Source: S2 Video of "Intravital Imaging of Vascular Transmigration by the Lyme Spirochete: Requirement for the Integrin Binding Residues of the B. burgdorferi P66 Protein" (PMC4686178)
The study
The authors inject fluorescent Borrelia burgdorferi into the tail vein of mice and image the vessels and tissue near the surface of the knee in the living, anaesthetised animal, to study how the bacteria leave the bloodstream and which bacterial surface proteins matter.

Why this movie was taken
It is one of two example recordings supporting the description of the imaging assay; no mutants are compared. The mouse is Cd1d-/- (BALB/c background) and lacks iNKT cells, immune cells that act against this bacterium around knee vessels. It received 4x10^8 bacteria of the infectious strain GCB726, which express GFP (green), 24 h before imaging. Alexa Fluor 555-conjugated anti-PECAM-1 antibody labels the endothelium of blood vessels (shown red to orange). Single panel, spinning disk confocal. Clock at top right, read as h:min:s, runs 17:31:55 to 17:37:54, about 6 min, roughly 1 s per frame if evenly spaced. Scale bar 41 µm.

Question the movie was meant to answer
Where are the bacteria relative to the labelled vessels, and how, if at all, do they move over time?

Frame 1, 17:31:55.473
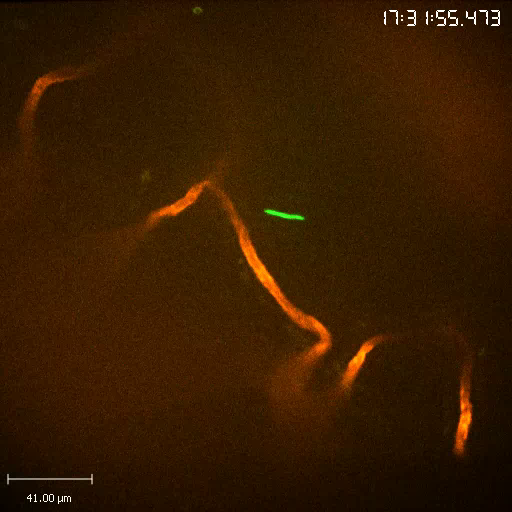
The system is a capillary bed near the surface of the mouse knee, 24 h after *Borrelia burgdorferi* entered the blood. Endothelial cells form the barrier between blood and tissue, and PECAM-1, concentrated at their junctions, marks the vessel walls. The spirochete swims without external flagella: in other work, flagellar bundles in its periplasm rotate against the cell cylinder and drive waves along the body, which lets it push through dense matrix. To leave the blood it must resist flow, adhere to endothelium and cross the wall. Here iNKT cells, which normally act against it around these vessels, are absent, so escaped bacteria probably survive more readily. The recording asks where the bacteria sit and whether they move.

Now, PECAM-1 outlines narrow, winding vessels about 6 µm wide, consistent with capillaries, which fade where they leave the focal plane. One GFP-expressing spirochete, nearly straight and roughly 19 µm long, lies about 15 µm from the nearest labelled wall, with no labelled vessel around it. It is therefore probably extravascular and already past the endothelial barrier, though a poorly labelled or out-of-plane vessel cannot be excluded. Its GFP shows an intact cell that has kept its protein, but one frame cannot show whether it is motile.

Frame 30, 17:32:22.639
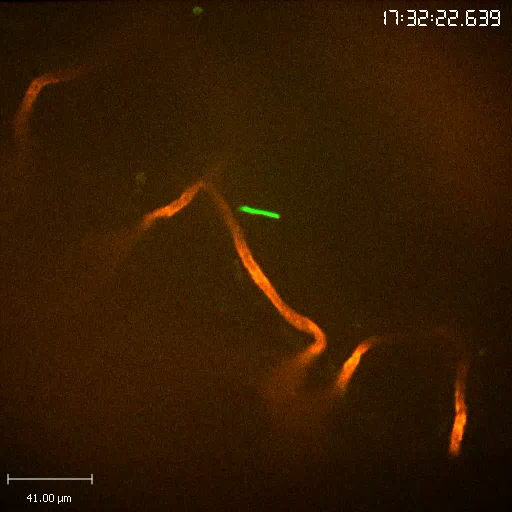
The spirochete is alive and swimming. It shuttles along its own long axis: about 6 µm toward the nearest capillary in 6 s, back out about 9-10 µm to roughly 18 µm from the wall, then about 12 µm toward it again. Each run averages about 1 µm/s. The vessels shift together by only 2-3 µm, so tissue drift cannot explain this. The leading tip now lies about 5 µm from the PECAM-1-labelled wall, without visible contact, and has just slowed.

The cell changes direction without turning round. In other work, *Borrelia* swims when the motors at its two poles turn in opposite senses, and it reverses when both switch together [PMC7225975], so probably the same happens here. It swims far more slowly than the roughly 13 µm/s reported in culture medium [PMC10703414], as expected if tissue resists it. Travel along one line, at nearly constant orientation, suggests that matrix fibres confine it to a narrow track, which the movie does not show. Steady capillary flow would not carry it back and forth, which strengthens the extravascular reading. Approaching the capillary may be chance rather than attraction or re-entry.

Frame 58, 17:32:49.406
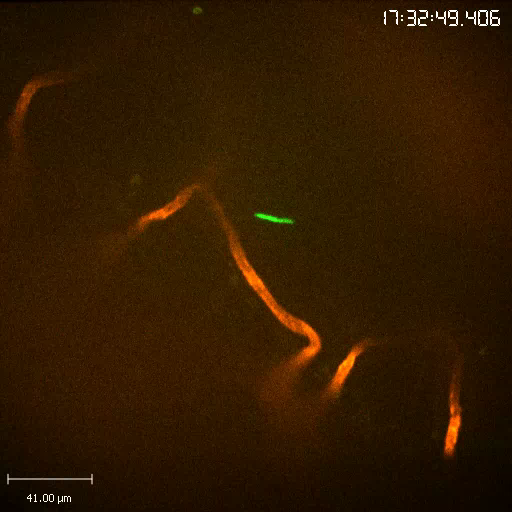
The spirochete reaches the capillary, stays at its edge for about 5 s, and swims back out along the same line. It hesitates for about 4 s at 5 µm from the wall, then advances at roughly 1 µm/s until, from 17:32:28 to 17:32:33, its leading tip meets or slightly overlaps the edge of the PECAM-1-labelled wall, at least in projection. The leading part of the body lies at a slight angle to the rest there, so the tip is either pressed against the wall or following a bend in its path; one visit cannot separate these. It then reverses without turning and retreats about 15 µm, first at roughly 1.2 µm/s, then at about 0.5 µm/s. The vessels drift some 3 µm the opposite way, so this is self-propelled. Its near end now lies about 15 µm from the wall, roughly where it began.

The brief encounter shows no lasting adhesion and no entry into the vessel, which favours the earlier reading that the approach was chance. The wall may have blocked the cell, or the motors may simply have switched, since it also reversed away from the wall. The slowing during the retreat probably reflects resistance from matrix.

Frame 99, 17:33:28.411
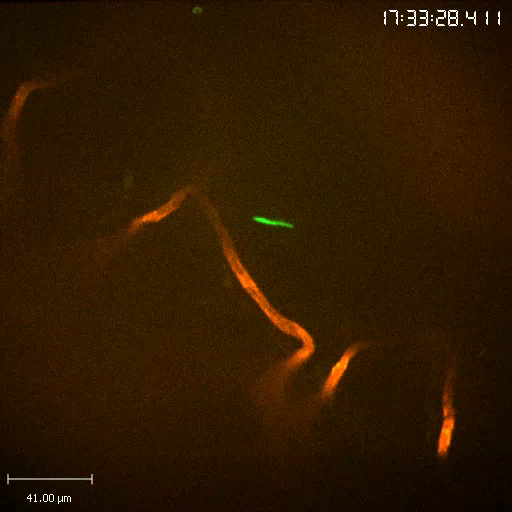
The spirochete keeps shuttling along the same track, and this time it turns back before reaching the capillary. It first keeps moving outward for 11 s at about 0.6 µm/s, reaching about 21 µm from the wall by 17:33:01, its farthest point so far. It then swims about 15 µm toward the vessel at roughly 1 µm/s, and by 17:33:16 its leading tip is about 6 µm from the PECAM-1-labelled wall. From there it backs away about 12 µm at 1 µm/s, ending roughly 18 µm out. The vessels drift steadily by only about 3 µm, so these are active runs.

Reversing without visible wall contact weakens the idea that the endothelium blocked the earlier approach. More likely the polar flagellar motors switch on their own, or unlabelled matrix stops the cell. The track also shifts slightly sideways with the vessels, as expected if the cell is held in the surrounding tissue. Repeated reversals give much movement but little net displacement, so over this interval it neither re-enters the vessel nor disperses.

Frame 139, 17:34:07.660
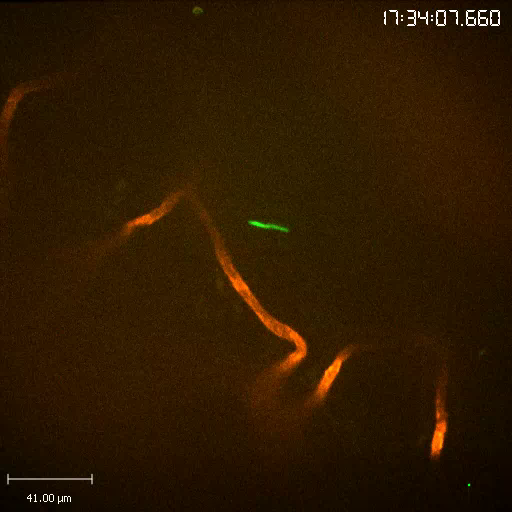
The spirochete makes two nearly identical shuttles along the same track without reaching the capillary. It swims about 10 µm toward the vessel and back out about as far, then repeats this over 11-12 µm each way. Every leg takes close to 10 s and averages 1.0-1.2 µm/s. Its nearer tip turns back about 7 µm from the PECAM-1-labelled wall both times, at 17:33:38 and 17:33:58, and about 19 µm out at the other end, where it is now. The vessels drift only about 3 µm in one direction, so the shuttling is active.

Turning twice at each of two matching points, the inner one well short of the endothelium, favours confinement by unlabelled matrix, although regular motor switching could also do this. The cell's slight bends stay at fixed places in the tissue while the body slides past them. The part farther from the vessel looks wavier and dimmer because of where it lies: the track itself is probably bent and dips slightly out of focus there. This supports a cell threading one narrow path. Still extravascular in appearance, it is motile but locally confined, with no sign of adhesion or re-entry.

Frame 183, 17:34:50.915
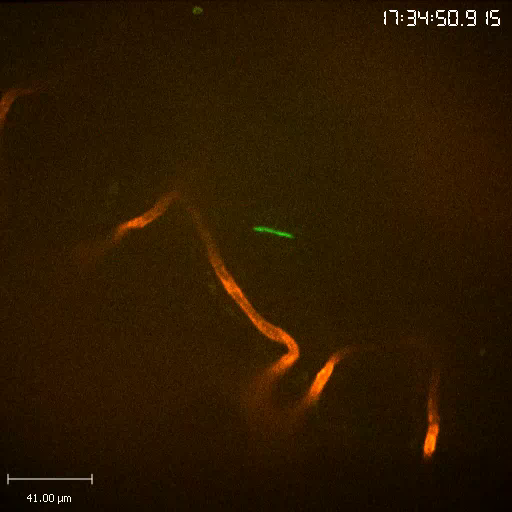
The spirochete keeps shuttling along the same track but now ends farther from the capillary than before. It swims about 9-10 µm toward the vessel at roughly 1 µm/s, turning near 9 µm from the PECAM-1-labelled wall at 17:34:16, and backs out about 10 µm. It then makes a shorter advance of about 7 µm and lingers for about 3 s near 13-14 µm from the wall. A steadier retreat of about 12 µm at 0.8 µm/s follows, leaving it roughly 25 µm out and slowing.

The vessels drift about 4 µm, and the track shifts sideways with them, supporting a cell held in tissue. Inner turning points that move outward from run to run weaken the idea of a fixed obstacle and fit irregular motor switching along a matrix-guided path. This is the farthest it has gone, but so far only a few micrometres beyond earlier turning points, so it is not yet escape. Its GFP looks dimmer because most of the body now lies in the outer stretch of the track, which is dim whichever part of the cell occupies it and is probably out of focus. The cell still neither adheres nor re-enters.

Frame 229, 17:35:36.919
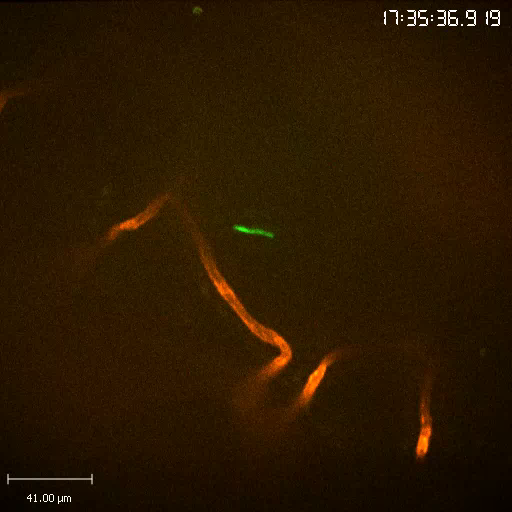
The spirochete turns back from the farthest point yet and keeps shuttling without a pause. It first edges out to about 26 µm from the PECAM-1-labelled wall at 17:34:54, then swims in about 9 µm, reaching 16-17 µm by 17:35:06. It backs out about 8 µm, swims in about 8-9 µm to roughly 16 µm at 17:35:26, backs out about 6 µm to 22 µm at 17:35:33, and is now on its way in again, about 19 µm out. Runs last 7-12 s at 0.7-0.9 µm/s. The vessels drift about 4 µm overall.

The return inward shows that the earlier excursion was not an escape. The stretch it patrols has nevertheless moved outward: its inner turns are now about 16 µm from the wall, compared with 6-9 µm before. That outward shift while the wall stays untouched means this vessel is not setting where it turns. The body looks straighter or wavier according to where it lies on the track, so shape changes at this frame rate report the bent path more than flagellar waves. The near end brightens as the cell moves back in, consistent with the dimming being a focus effect.

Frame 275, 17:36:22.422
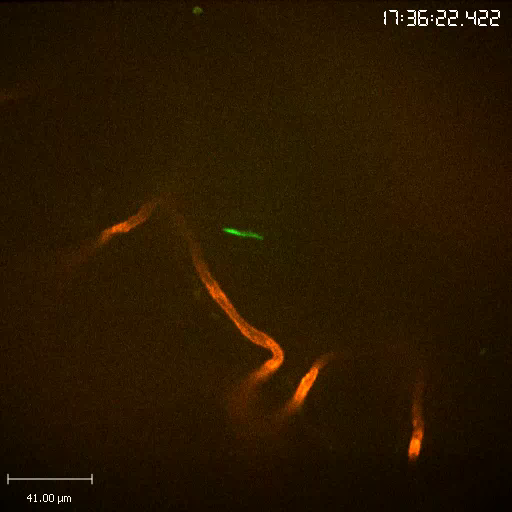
The spirochete settles into short, regular shuttles on the same track, with little net displacement. It swims in to about 13 µm from the PECAM-1-labelled wall by 17:35:46, out to about 21 µm, in to about 15 µm at 17:36:02, out to about 21 µm again, and in to about 14-15 µm at 17:36:17. It is now heading out, about 18 µm from the wall and within 1-2 µm of its starting position. Its runs cover 6-9 µm in 7-13 s at 0.7-1.0 µm/s. The vessels drift steadily by about 4 µm, and the cell is carried along with them, as expected if tissue holds it.

The cell slows little between these reversals, so the shorter runs probably reflect earlier motor switching rather than matrix gripping the cell. Turning points at each end agree within about 2 µm, which would also fit soft barriers in the path. The cell remains extravascular in appearance and locally confined, with no visible contact with the endothelium.

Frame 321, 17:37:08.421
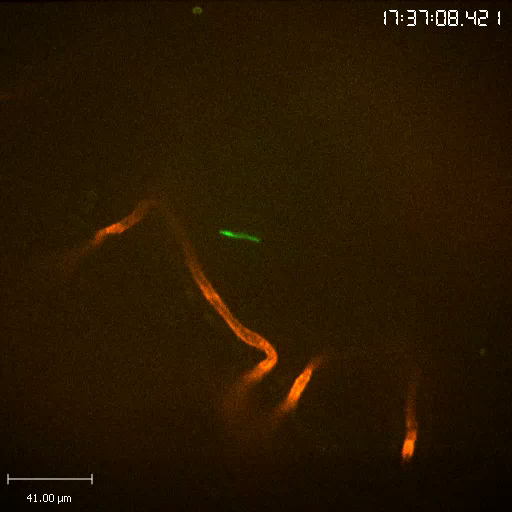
The spirochete makes a longer shuttle on the same track, again without reaching the capillary. It backs out about 6 µm, to roughly 24 µm from the PECAM-1-labelled wall at 17:36:29. It then travels about 13 µm inward at roughly 0.8 µm/s, and by 17:36:45 its leading tip is about 11 µm from the endothelium. It retreats about 9 µm at 1 µm/s, swims in about 6 µm, and is backing out again after about 6 µm, ending roughly 20 µm out, within about 2 µm of where it began. The vessels drift only about 3 µm.

The long inward run shows that the preceding short shuttles were not progressive trapping: the path between those turning points and well inside them is still open. Varying run lengths fit irregular switching of the polar motors, while the unchanged orientation still suggests guidance by unlabelled matrix. Still extravascular in appearance, the cell shows no sustained travel toward or away from this vessel.

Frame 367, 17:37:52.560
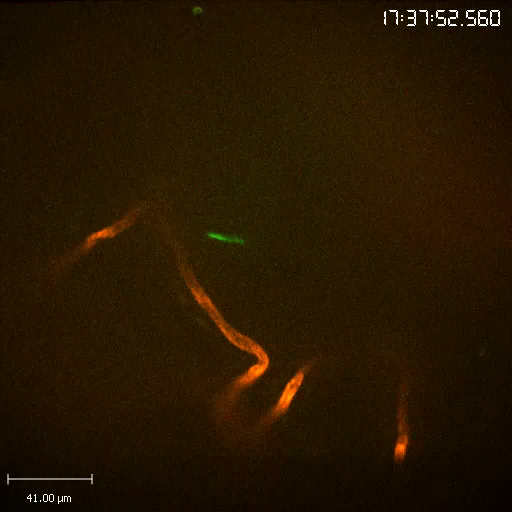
The spirochete goes on much as it began, alive, motile and probably extravascular, shuttling along its track without reaching the capillary. It backs out to about 24 µm from the PECAM-1-labelled wall at 17:37:14, swims in about 6 µm, out about 5 µm, and in about 7-8 µm, bringing the tip to about 15 µm from the endothelium at 17:37:39. It then retreats about 7 µm and is now about 4 µm into another inward run, roughly 18 µm out. The vessels drift about 4 µm in one direction, so the alternation is active.

The cell reverses every 6-12 s here, and 32 times in the six minutes, with runs averaging about 11 s. No excursion was missed at one frame per second, though sub-second flexing could be. This regular alternation supports repeated polar motor switching along a matrix-guided path. Over the recording the cell made one wall contact of about 5 s in projection and no lasting adhesion, re-entry or escape. Its exit from the blood, presumably earlier, was not recorded.

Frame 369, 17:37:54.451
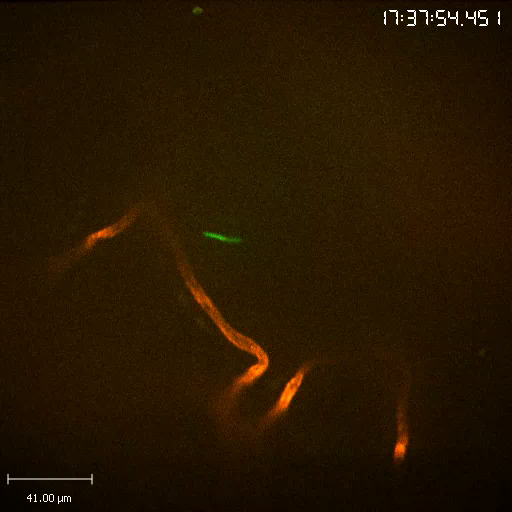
The spirochete continues the inward run it had begun, swimming along the same track toward the capillary. It advances about 1.5 µm in 1.9 s, at close to 0.8 µm/s, while the nearby vessel shifts by less than 1 µm. Its leading tip is now about 15-16 µm from the PECAM-1-labelled wall, again without contact. The run started about 7 s earlier and has kept one direction and speed, probably with the polar motors holding a coordinated state before the next switch.

Faint PECAM-1 signal bridges the lower vessel segments, flickering slightly from frame to frame with small changes in focus; it has been there since the start and is weaker now. These segments are therefore probably parts of one looping capillary that passes out of the focal plane, not separate blind-ended vessels. The recording ends with the cell motile, probably extravascular and still on its original track; so short an advance does not indicate attraction to the endothelium or re-entry.

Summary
*Borrelia burgdorferi* swims by rotating flagella enclosed in its periplasm, which in other work drive waves along the body [PMC7225975] and push it through dense tissue. Here, 24 h after injection, one GFP-expressing spirochete 18-19 µm long shuttles beside a PECAM-1-labelled capillary. It starts about 14 µm from the wall (17:31:55), meets it in projection for about 5 s around 17:32:31, then backs away without turning round. It reverses 32 times in six minutes, in runs of 5-21 µm lasting 6-30 s (mean 11 s) at 0.6-1.2 µm/s, and never pauses for more than a few seconds. It covers about 300 µm of path. After the contact its inner turning points lie 6-9 µm from the wall until 17:34:16, then 11-18 µm; its outer ones lie 18-26 µm out. It ends about 15-16 µm out, in mid-run (17:37:54), so there is no net approach. The vessels drift about 30 µm overall and carry the cell with them. Matrix probably guides it, while switching flagellar motors probably reverse it. No lasting adhesion, re-entry or dispersal is seen.

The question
The movie answers partly. The position relative to labelled vessels is clear: the spirochete lies beside a capillary with a visible gap (17:31:55, 17:33:28, 17:34:50, 17:37:08, 17:37:54). It is therefore probably extravascular, but a single plane cannot exclude an unlabelled or out-of-focus vessel. The movement is also clear: active back-and-forth travel along one path, best seen from 17:31:55 to 17:32:49, in the even 10 s shuttles from 17:33:28 to 17:34:07, and around 17:36:45. Net displacement is small once vessel drift is subtracted. The movie does not show how or when the cell left the blood, and one bacterium cannot show how typical this behaviour is.

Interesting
1. *The track is a fixed, bent path in the tissue.* The cell's slight bends stay at the same places relative to the vessel while the body slides through them, and the whole path moves sideways with the vessels. This could mean guidance by collagen, or confinement in an unlabelled lymphatic or other channel. I am confident that the path is fixed in the tissue, but not of the structure. Second-harmonic imaging with LYVE-1 labelling and a plasma dye, in z-stacks, would test this.

2. *Reversals are regular in time but not in place.* Runs mostly last 7-16 s, while turning points wander by several micrometres and shift outward after about 17:34:30. This fits motor switching better than one fixed barrier, with moderate confidence; soft obstacles could contribute. In culture, a *cheA2* mutant fails to reverse [PMC10703414], so comparing such a mutant in the same tissue would test whether switching or obstacles cause the turns.

3. *The two ends look different because of where they lie.* The end nearer the vessel is often brighter and the other dimmer (17:33:28, 17:37:08), but the dim stretch begins at a fixed place about 26 µm from the wall, whichever part of the body is there. The track probably dips out of focus at that point, so the difference is weak evidence for unequal flagellar bending. Frames 1 s apart are too slow to show flagellar waves; fast volumetric imaging would be needed.

